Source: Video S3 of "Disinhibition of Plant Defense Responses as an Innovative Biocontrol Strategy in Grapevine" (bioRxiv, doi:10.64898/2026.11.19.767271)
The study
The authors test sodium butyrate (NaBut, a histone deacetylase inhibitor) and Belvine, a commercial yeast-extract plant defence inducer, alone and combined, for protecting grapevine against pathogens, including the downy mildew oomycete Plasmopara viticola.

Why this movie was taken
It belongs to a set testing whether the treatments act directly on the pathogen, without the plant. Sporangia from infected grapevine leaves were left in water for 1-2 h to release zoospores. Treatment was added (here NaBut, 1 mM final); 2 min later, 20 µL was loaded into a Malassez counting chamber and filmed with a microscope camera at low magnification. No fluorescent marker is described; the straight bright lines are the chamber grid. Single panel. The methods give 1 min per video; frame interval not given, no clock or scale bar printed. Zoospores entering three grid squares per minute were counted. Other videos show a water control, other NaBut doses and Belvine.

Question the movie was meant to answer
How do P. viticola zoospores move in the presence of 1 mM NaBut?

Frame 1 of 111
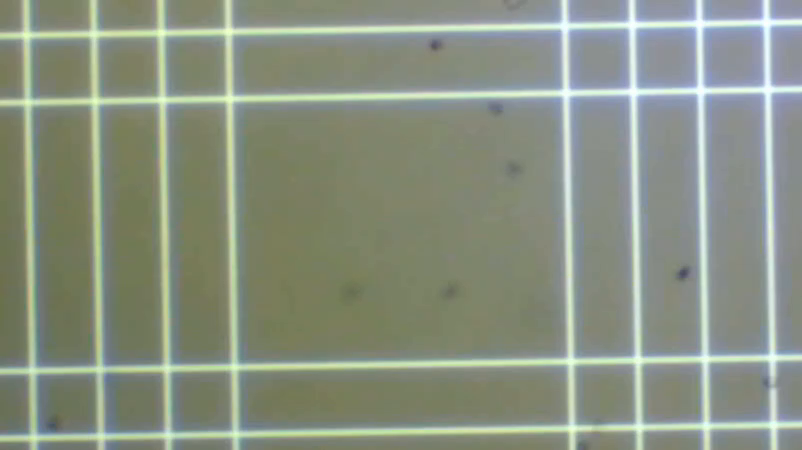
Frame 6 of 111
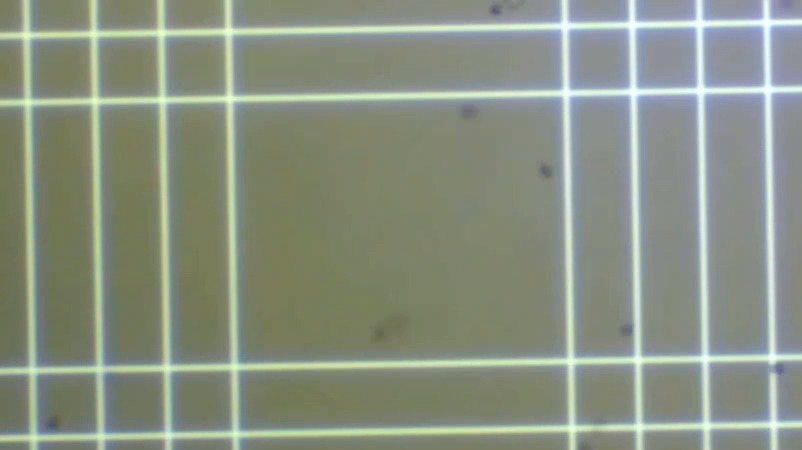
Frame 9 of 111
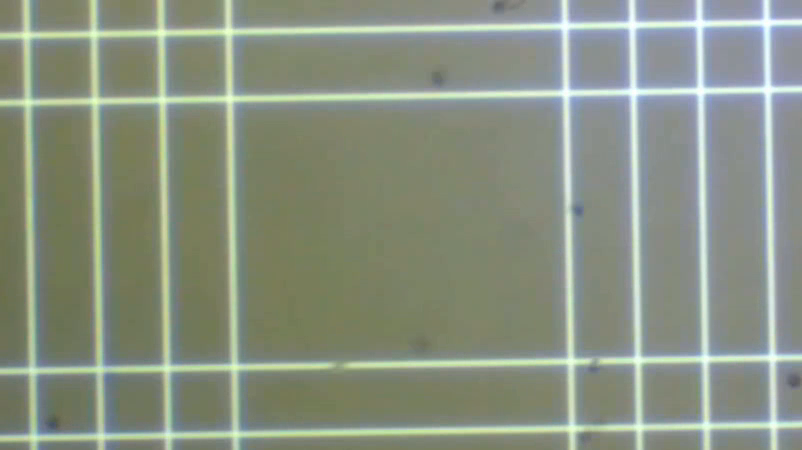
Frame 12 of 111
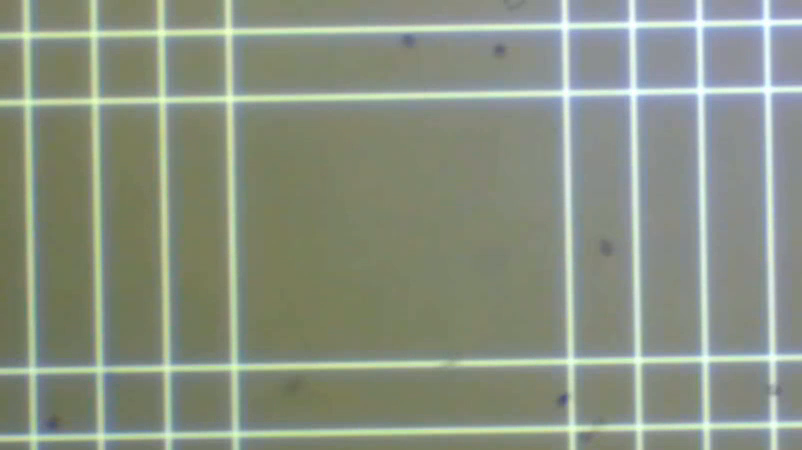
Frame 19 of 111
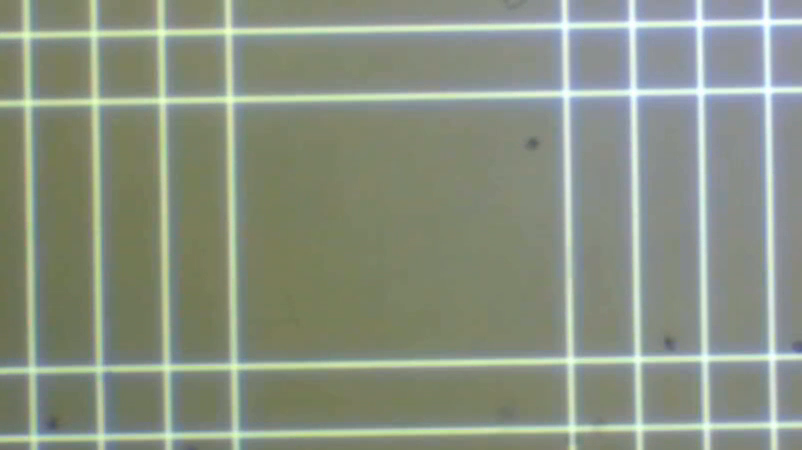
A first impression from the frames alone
Slow zoospore turns share a handedness: mostly clockwise as seen in the image. Seen: the looping cell's headings go up, right-down, down, left, up, right-down, left, up, right, down, left. Taking the smaller angle at each step, this is about 2.5 clockwise revolutions over frames 57-107, with only small reversals, in loops about 20-25 µm across on the assumed scale. The slow lower-right cell makes a little more than one clockwise turn over frames 1-19. The late right-edge newcomer and the left-edge returner also turn clockwise. The notes called these separate reorientations. Inference: a shared sign suggests a steady chiral bias, such as near-wall circling or asymmetric flagellar beating, rather than random single turns. Established: microswimmers near a surface often circle with a fixed sense. The grid is sharp, so sharp cells are probably near the grid-bearing surface. Counterexamples: the descending newcomer (41-54) curves counterclockwise, and the cell that lingered at the top turns both ways. The sample is a handful of tracks.

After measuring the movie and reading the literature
In-focus mildew zoospores mostly turn one way
In five clips of grapevine downy mildew swimming spores, 14 of 16 dark, apparently in-focus cells that made a clean sharp turn went clockwise on screen, but all sharp turns taken together showed no significant one-sidedness and ordinary swimming showed none.

The first reader saw several slow zoospores turning clockwise in the 1 mM butyrate clip and suspected a chiral bias, perhaps circling near the chamber wall.

The evidence against a general claim comes first. I tracked every dark cell in this clip and in five others. Net winding of all tracks is balanced in S1-S4 (67 clockwise to 61, or 55 to 66 at coarser sampling). High-contrast cells that never turn sharply show no net sense, 36 to 29, so steady circling is not supported. Clean sharp turns of all cells, taken without regard to focus, are 20 clockwise to 12, which is not significant, and in the water clip they are 3 to 5.

In the named cells the observation is partly right. The corner cell at lower right loops clockwise, as does a later cell there. The long looper winds clockwise by about 1.4 turns when smoothed and up to 2.5 with coarser sampling. The right-edge newcomer and the left-edge returner could not be judged.

What survives is a subset. Among dark, apparently in-focus cells, 14 of 16 tracks with a clean sharp turn go clockwise on screen, p=0.004; without this clip it is 10 of 12. All such events before cleaning are 32 to 4, and each of five clips leans the same way. Reversed-time linking flips the sign, as it should. Projections show real arcs for most clean events. Faint cells lean the other way, 9 to 2, but they are poorly tracked and this fades at a higher cut.

The weakness is the cut. It was chosen after looking, and a second sharpness measure separates the events only weakly. I put a real handed turning in high-contrast cells at about 0.55.

Seen: a one-sided sign of sharp turns in this subset. Untested: depth, the wall, the flagella, and any butyrate effect. The water clip gives only one clean high-contrast event, so it is no real control; the Belvine mixture stops the cells. The frame interval and camera mirroring are unknown.

The source paper counts cells entering squares and plots percent motility in Figure S3; direction is not reported. The nearest paper, on Phytophthora parasitica, reports equal turning to both sides. Handed swimming near surfaces is known in bacteria. I found no report of handed zoospore turns, but searched only open abstracts and a few papers.

A simple test: film with known camera orientation, focus on the floor and then on the coverslip, and see whether the turns reverse.

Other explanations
1. Chance plus a cut chosen after looking. FOR: balanced whole-track winding, clean turns 20/12 without the cut, 16 tracks only. AGAINST: same lean in five clips and at cuts of 15, 17, 20. About 0.3.
2. One or two cells circling in the lower-right corner of S3, counted more than once. FOR: tracks 5, 9 and 12 share that corner and two cells meet there at frames 44-48. AGAINST: without S3, still 10/2 tracks. About 0.1 as the whole story.
3. Steady near-wall circling, the first reader's inference. FOR: the looper and corner cells. AGAINST: 36/29 in non-turning cells. About 0.1.
4. Bulk flow. AGAINST: swimmers cross in all directions and debris stays still. Under 0.05.
5. Tracking or undersampling artefact. FOR: frame interval unknown. AGAINST: ambiguous steps excluded, time reversal flips the sign. About 0.1.
6. Butyrate effect. Not excluded by the water clip, which has one clean high-contrast event, but the lean is there across 0.1-10 mM with no dose trend visible. About 0.1. These rivals overlap.

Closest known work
NEAREST, PMC9068220 (passages read): Phytophthora parasitica zoospores. Same: straight helical runs broken by turning events, circular curves in the rotation phase of a turn, chiral body and off-axis flagella. Differs: reports an EQUAL preference of turning directions, in cells it discusses as swimming near the water/air interface, with no split by focus. Left as new: a one-sided sign in P. viticola, only in the high-contrast subset.
PMC11554144 (passages read): Phytophthora run-and-tumble; mentions perpetual circular swimming with calcium modulators; no handedness in the passages found.
PMC5114239 (passages read): untreated P. viticola swims helically almost straight; dinactin-treated cells spin in tight circles; no sense given.
PMC9586295 (passages read): biflagellate Heterosigma makes more sharp turns near a vertical wall; no handed turning in the passages found.
PMC4438609 (abstract only): E. coli circles near surfaces, with sense set by the surface; analogy only.

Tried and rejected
Overall clockwise bias of all tracks: not found. Clean sharp turns without contrast split: 20/12, not significant. Steady curvature of high-contrast cells: not found. Drift or repeated frames: excluded. Linear contrast-curvature relation: borderline in S3, absent in S1+S2+S4. Sharpness ratio as depth measure: weak. Opposite sense in faint cells: suggestive, falls to 5/9 tracks at a cut of 20, and faint tracks are often mislinked. Slow cells as the special class: 5/2 in S3, 12/10 in S1, S2, S4.

